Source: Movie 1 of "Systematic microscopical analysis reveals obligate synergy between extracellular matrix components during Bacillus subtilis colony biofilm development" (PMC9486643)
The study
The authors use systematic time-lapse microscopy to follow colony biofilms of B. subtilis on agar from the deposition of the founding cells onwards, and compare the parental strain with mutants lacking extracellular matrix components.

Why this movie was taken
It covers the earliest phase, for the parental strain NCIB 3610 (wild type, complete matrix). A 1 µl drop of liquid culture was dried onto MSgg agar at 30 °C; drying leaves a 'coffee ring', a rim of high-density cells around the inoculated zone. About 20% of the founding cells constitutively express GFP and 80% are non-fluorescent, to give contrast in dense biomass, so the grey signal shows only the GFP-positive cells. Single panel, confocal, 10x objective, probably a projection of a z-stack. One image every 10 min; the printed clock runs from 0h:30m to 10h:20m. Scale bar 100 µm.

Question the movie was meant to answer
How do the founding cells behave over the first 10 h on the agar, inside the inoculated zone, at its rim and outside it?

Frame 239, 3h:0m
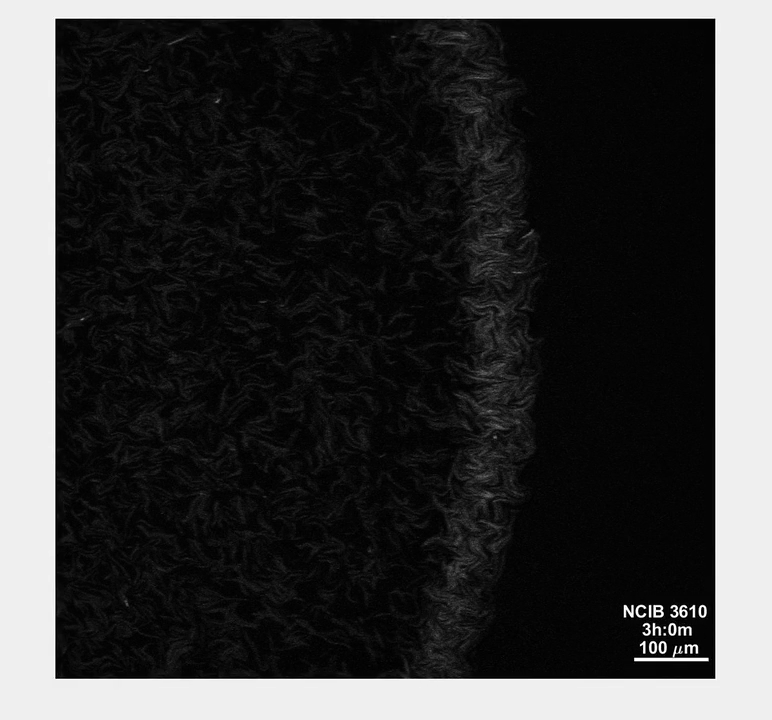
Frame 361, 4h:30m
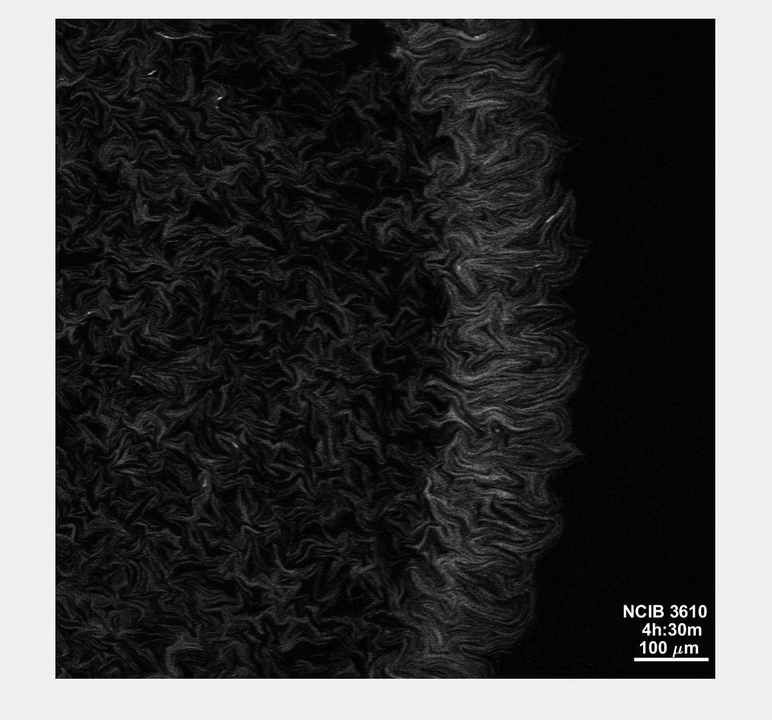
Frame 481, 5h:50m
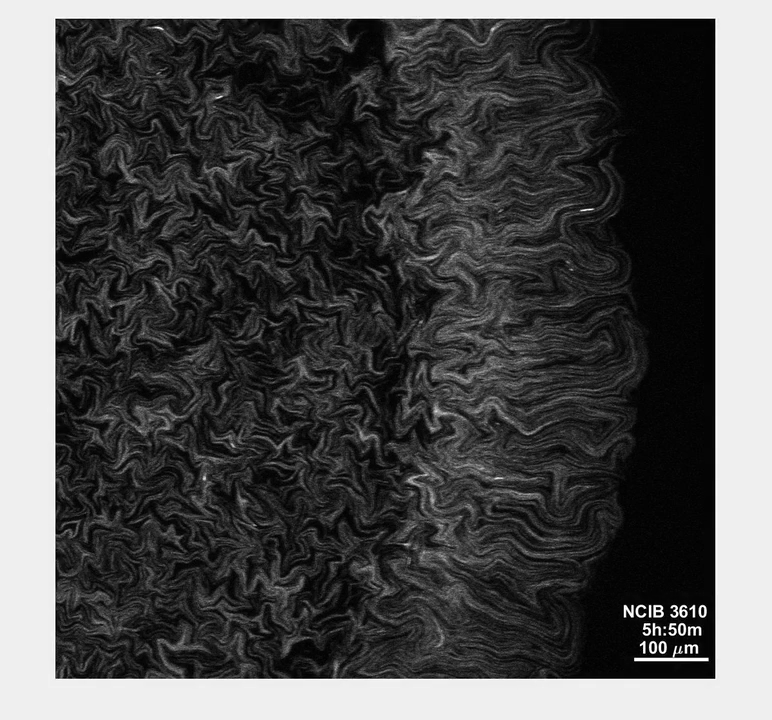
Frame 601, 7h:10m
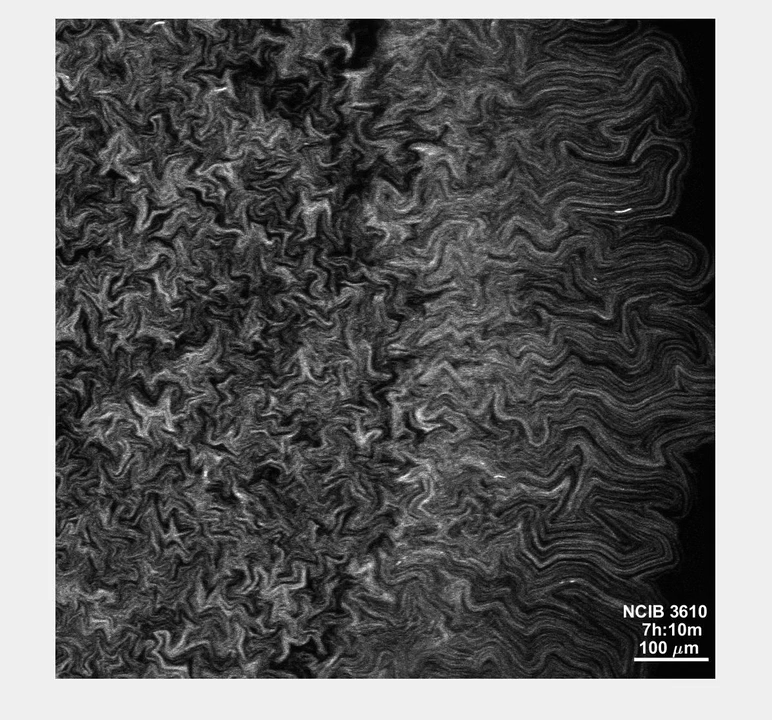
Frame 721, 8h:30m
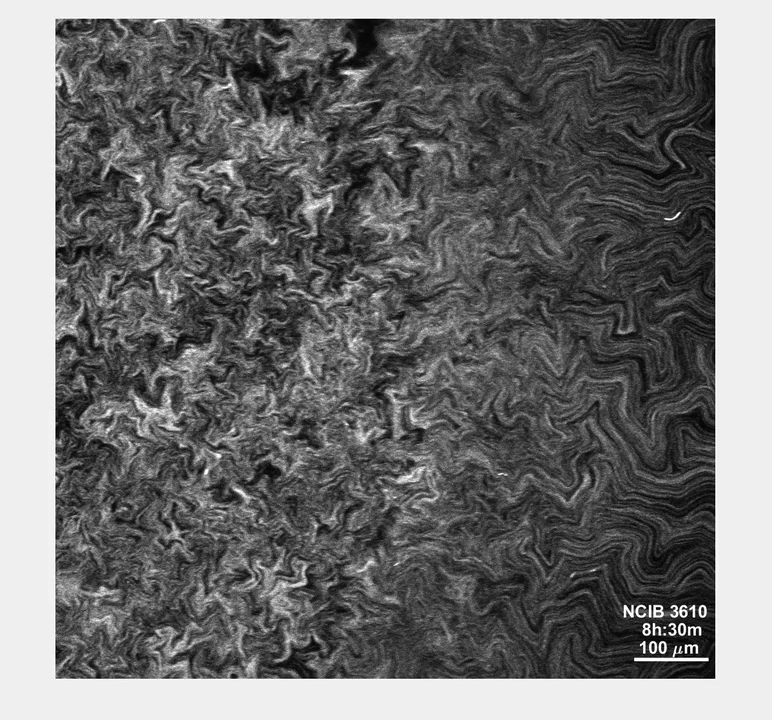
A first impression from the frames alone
Early rim widening is near-exponential, then its relative rate falls while the front still speeds up. Using the widths and advances in the notes, the rim goes from 80-100 µm (3h:0m) to about 170 µm (4h:30m) to about 280 µm (5h:50m), a doubling time near 100-110 min. From 5h:50m to 6h:50m it is nearer 140 min, although absolute front speed still rises. Later the mid-rim and then strands about 100 µm outside it lock in place. I infer that growth across the whole rim drives early expansion, and that the growing or sliding zone then retreats to an outer belt. The cause (stacking, nutrient limitation or friction) is open.

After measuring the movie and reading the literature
Young biofilm rim outgrows its stretching edge belt
A young biofilm's dense rim at first stretches across most of its width, but as it widens the old inner part stops spreading while a belt behind the outer edge keeps stretching, with a rate set mainly by distance from the edge rather than by time.

What cannot be tested comes first: these are maximum projections of a field the front leaves after about 7 h, so neither stacking nor cell elongation can be measured, and the cause stays open.

When a drop of B. subtilis dries on agar it leaves a dense ring of founder cells. The first reader proposed that this rim first widens almost exponentially because all of it grows, and that the active zone later retreats to an outer belt.

The widening is real. Rim width is 90, 174, 272 and 353 µm at 3.0, 4.5, 5.83 and 6.67 h; doubling times lengthen from 95 to 124 to 133 min while front speed rises from 0.46 to 1.22 µm/min. "Near-exponential" fits only about 3.0-4.5 h, and acceleration is flattening by 6.5 h. The rim also widens inwards around an almost fixed line in the original ring.

I ran the velocity test the reader asked for, validated on synthetic stretching. At 3-5 h the rim stretches across its width at about 0.2-0.5 per h, less inside. By 7.3-7.8 h the original ring stretches at 0.02 and the next 60 µm at 0.08, while the outermost 80 µm stays near 0.4. This pattern appears in 3 of 3 early films (WT, sipW, tasA), though the tasA ring has not fully stopped.

Does the zone retreat? In agar coordinates yes; from the moving front, no. In wild type, stretching at 40-80, 80-120 and 120-160 µm behind the front is nearly steady to 7 h. In all three films distance remains the main correlate when time and brightness are held (-0.68, -0.79, -0.66), and at fixed distance stretching does not decline with time. The simplest account, an inference, is that a graded edge zone is outrun by the front once the rim is wider than the zone. Limits: the rim is too narrow before 5 h to test a fixed zone from the start; sipW stretching rises at fixed distance; tasA falls at 7.5 h, when its front is at the field edge.

My first reading, that local crowding controls arrest, did not survive: brightness has little or opposite effect once distance and time are held. Vertical growth is plausible from published work but untested here. The paper's later 4.25 µm/min also requires a deeper zone or faster growth than measured here.

The source paper concludes that expansion is peripheral, but measures edge motion only from 10.5 h. A fixed-width edge zone giving exponential-then-linear expansion is known in E. coli, and a later bulk-to-edge transition in B. subtilis. What is left is an early, small-scale, quantified case of a known kind.

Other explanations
1. Active retreat of the zone with time (nutrients, oxygen, age): 0.2. For: tasA falls at every distance at 7.5 h; apparent total increase (stretching plus GFP) falls with time at fixed distance in tasA (partial -0.70) and sipW (-0.37), weakly in WT (-0.12). Against: stretching itself does not decline at fixed distance in any of 3 films overall.
2. Growth goes vertical (buckling, stacking) in the old rim: 0.5 as the reason for the profile (not exclusive of the best explanation). For: ring brightness rises while stretching falls; E. coli and chaining B. subtilis precedents. Against: projected WT ring GFP plateaus by 7.5 h, but a projection undercounts stacked cells. Untested.
3. Local crowding, brightness as proxy: 0.2. For: simple correlation of total increase with brightness -0.88, -0.87, -0.93. Against: with distance and time held, brightness has only weak partial correlation with total increase (-0.12, -0.27, -0.35) and a positive one with stretching (+0.38, +0.20, +0.37). My earlier crowding reading is dropped.
4. Matrix-dependent friction as the sole cause: 0.1. sipW and tasA still show it; epsH, bslA, tapA early films were not opened.
5. Artefact: 0.03, given synthetic tests, flat background and 3 films.

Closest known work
NEAREST, opened: PMC12106844 (E. coli colonies, Nat Commun 2025): brief exponential stage, then linear expansion because a peripheral monolayer of constant width (~60 µm in simulation) moves outward while interior cells turn vertical; not nutrient limited. Same: exponential-then-edge logic and a fixed-width zone. Differs: E. coli, single-cell founders, no chains or coffee ring, velocity profile from simulation in the passages read.
PMC6491038 (opened by passages): B. subtilis biofilms on MSgg accelerate then decelerate; bulk-to-edge transition attributed to nutrient limitation, peak about 18 h, ~1 mm edge zone. Differs: colony scale, later, osmotic matrix mechanism.
PMC6533293 (opened by passages): chaining B. subtilis; central region becomes stationary while GFP growth does not slow. Differs: no rim kinetics seen.
PMC4403855 (opened by passages): chain loops push outward; no early rim kinetics seen.
PMC3498271, PMC5296600: abstracts only; monolayer rim around multilayer, and non-multiplying cells behind a swarm front.
PMC9486643: source.
Left as new: the measured stretching profile and its timing in a coffee-ring rim of B. subtilis (3-8 h), including inward widening around a nearly fixed line.

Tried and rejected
Drift, display rescaling, saturation, repeated frames and velocimetry bias: rejected as causes. Single front threshold failed in some early WT frames and in sipW; local, background-adjusted thresholds were used. Crowding (brightness) as the main control: dropped after the partial correlations (first attempt failed). It also failed at similar brightness: above about 65 the WT ring increases more slowly than the interior, while mutant rims lie above their interiors. A strictly fixed profile in every strain: not accepted (sipW rises, tasA drops late). Late tapA front was only viewed, near-linear from 10.5 to 13.8 h. Not run: z-height, raw-data velocimetry, chain elongation, wider field.

